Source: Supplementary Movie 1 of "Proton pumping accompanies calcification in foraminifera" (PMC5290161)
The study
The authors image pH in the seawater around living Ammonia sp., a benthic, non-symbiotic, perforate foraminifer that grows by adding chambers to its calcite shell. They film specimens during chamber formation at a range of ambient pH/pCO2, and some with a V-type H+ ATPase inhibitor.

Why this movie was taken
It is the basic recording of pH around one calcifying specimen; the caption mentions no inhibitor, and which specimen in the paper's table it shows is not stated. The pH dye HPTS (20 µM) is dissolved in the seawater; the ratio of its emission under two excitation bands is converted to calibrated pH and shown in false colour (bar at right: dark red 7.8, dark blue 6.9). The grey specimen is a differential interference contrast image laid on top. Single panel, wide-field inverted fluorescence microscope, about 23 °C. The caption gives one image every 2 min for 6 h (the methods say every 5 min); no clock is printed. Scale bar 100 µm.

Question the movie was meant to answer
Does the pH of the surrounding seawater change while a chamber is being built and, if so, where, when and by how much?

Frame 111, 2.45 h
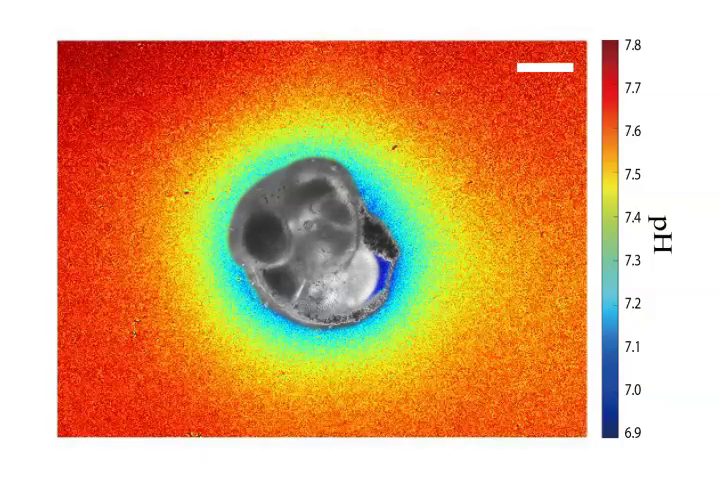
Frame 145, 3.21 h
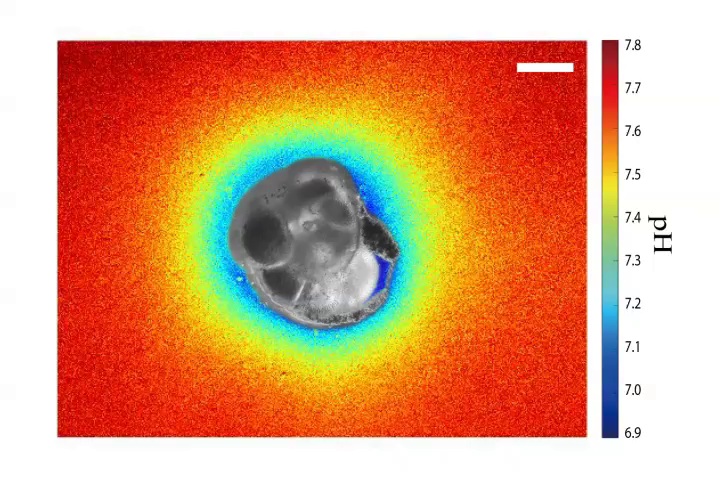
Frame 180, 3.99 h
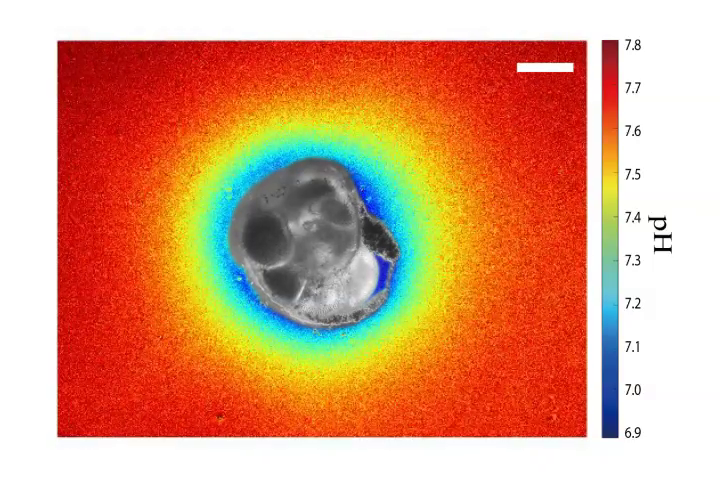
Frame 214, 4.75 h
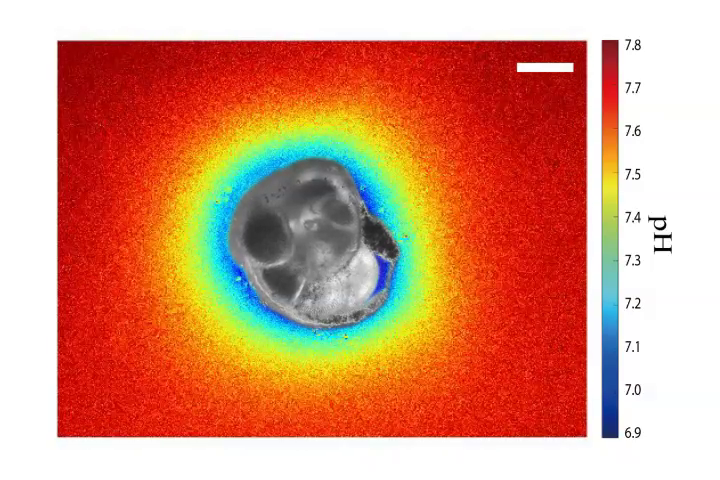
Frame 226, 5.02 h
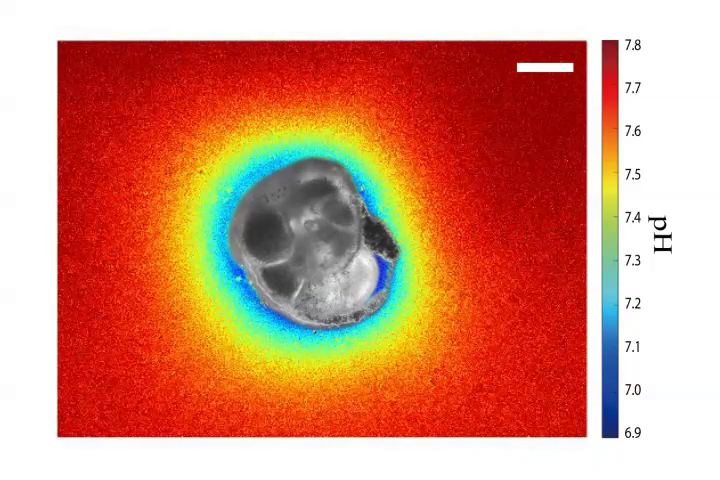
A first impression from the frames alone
The cell builds its shell for hours inside water that is probably corrosive to calcite. Seen: water at the shell stays near or below about pH 7.3, and the gap near 7.0, for several hours. Established: in seawater of ordinary alkalinity, carbonate falls with pH, and calcite would be undersaturated in this range whether pH falls by proton export or by added CO2. Inference: the deposition site must be sealed from the outside by membrane, cytoplasm or organic layers, most notably on the old whorls if they gain a layer. The exposed old surface could even dissolve slightly, which would buffer the halo and could contribute to the pH floor.

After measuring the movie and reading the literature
A shell built inside water that dissolves shell
In one filmed single-celled animal, the water touching the whole shell became acid enough for about three to four hours that shell mineral should slowly dissolve there, so the new wall was probably forming in a space kept apart from that water.

What could not be tested comes first. Saturation at the shell was calculated, not measured; no film or figure here shows inside pH, a seal, or dissolution in this specimen; and the paper has no second movie. The claim is about one specimen.

The question was whether a calcifying Ammonia makes the water around its shell corrosive to calcite. The film shows a fall from pH 7.76 to 7.16-7.19 in a ring just outside the shell, and roughly 7.0 in the gap by the new chamber. The fall starts on the new-chamber side and reaches the old whorls at 1.9-2.4 h. At frame 93 the upper old side is still 7.44, so the reader's start is early there.

The paper's alkalinity, 2330 umol/kg, puts calcite saturation at pH 7.28-7.36, whichever way the acid arises. The reader's 7.3 is thus the threshold, not a margin. The plateau lies below 7.28 in 12 of 12 sectors by two colour conversions, for 3.0-4.1 h each. With errors included, omega is about 0.68 (0.45-0.99), and 2.3 far away.

Three measurements speak against a wide margin. Only 1 of 12 sectors is low enough to survive a full 0.15 pH offset, and by the last frame 2 of 12 are back above 7.28. Supplementary Figure 1 also shows colours about 0.3 below the pH tabulated for that specimen, so absolute values may be less secure than stated.

That calcite forms in an isolated space is likely, but it is the source paper's own model: a protective envelope over the complete shell, pH 9 inside, and independence from saturation. In Table 1, 10 of 10 untreated specimens reached 6.3-7.1, and one formed a chamber in bulk water that I calculate to be undersaturated throughout. Later papers say the same in general terms. What is left is a short calculation.

The idea that dissolving old shell sets the pH floor is not supported. Calcite in equilibrium would hold about 7.3, another specimen went from 7.7 to 6.4, and the modelled proton flux levels off at the same stage. It is not excluded as a contribution: bare shell could return up to 39% of the acid excess at pH 7.17.

A slight loss of old surface, at worst 0.1-0.3 um, is below what the film resolves. The edge shift of 0.7 um was present by 1.2 h and did not grow with the acid phase. Surface microscopy before and after one chamber, or calcite crystals beside the cell, would settle it.

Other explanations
1. Contact zone still saturated (absolute pH too low in the movie): about 0.1. For: 11 of 12 sector plateaus are within 0.15 of threshold, and the Supplementary Figure 1 mismatch. Against: the starting field reads 7.75-7.78, in line with Fig. 1b at time zero, although that is the same recording and so not an independent check; my pCO2 at pH 6.9 (7,068-7,206 uatm) matches the paper's ~7,200; wide-field blur probably makes the true surface pH lower still (inference).
2. Old shell dissolves and sets the floor: about 0.1. For: bare calcite in equilibrium would hold pH about 7.29-7.30, only 0.1-0.2 above the plateau, could return 39% of the acid excess at 7.17, or 71% at 7.0, and sectors end at similar values. Against: plateau and gap lie lower; specimen 5 fell from 7.7 to 6.4; modelled proton flux levels off from about 140 min.
3. Slight surface loss without pH control: about 0.15, untested. Worst case 0.11-0.26 um in 4 h. The edge shift of about -0.7 um appeared at 1.2 h, before most of the pH fall, and does not grow; a simulated 1.8 um shrink read 1.7 um. Losses under about 1 um cannot be seen.
4. CO2 rather than protons: threshold hardly changes, so the saturation claim stands either way. Bafilomycin argues against CO2 as main source, but 2 of 3 inhibitor specimens are listed with minima 7.1-7.2 from 7.5.

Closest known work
Nearest: PMC5290161 (source, opened): same recording, whole-shell low pH, envelope, independence from saturation; lacks a halo omega and the old-shell consequence.
PMC10284544 (opened, passages): cites the pH 6.9 and says Rotaliida can calcify under acidic conditions, low-Mg calcite perhaps resisting dissolution.
PMC12047421 (opened, passages): A. tepida, tightly controlled reservoir decoupled from ambient saturation.
PMC9013382 (opened, passages): Peneroplis strongly decalcified after 3 days in imposed water of pH 6.93, omega 0.53; different shell mineral and time.
PMC3499438 (opened, passages): non-calcifying foraminifera, no net dissolution; cites Glas, Langer and Keul 2012 on Ammonia, which I could not open.
PMC12573260 (opened, passages): review, membrane-enclosed external calcification space.
PMC9339005 (abstract only): corals building aragonite in undersaturated ambient water.
Left as new: only the calculated omega (about 0.7), its width and duration round one specimen, and the open question about the old outer face.

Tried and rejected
Gap steps 7.05/6.95: conversion artefact in dark blue; bar-hue has a floor at 7.06 there. Second colour conversion: agrees within about 0.05 on sector plateaus. Comparison with the Fig. 1b line: at 160 min my line reads 7.13 at the outer edge against about 6.9 in the figure, whose line appears to begin further in, near the gap; I could not align the two, and my 80-min row used the wrong frame, so this is no independent check. Edge recession: sub-pixel, does not follow the acid phase. Calcite clamp as main cause of the plateau: disfavoured, not excluded.

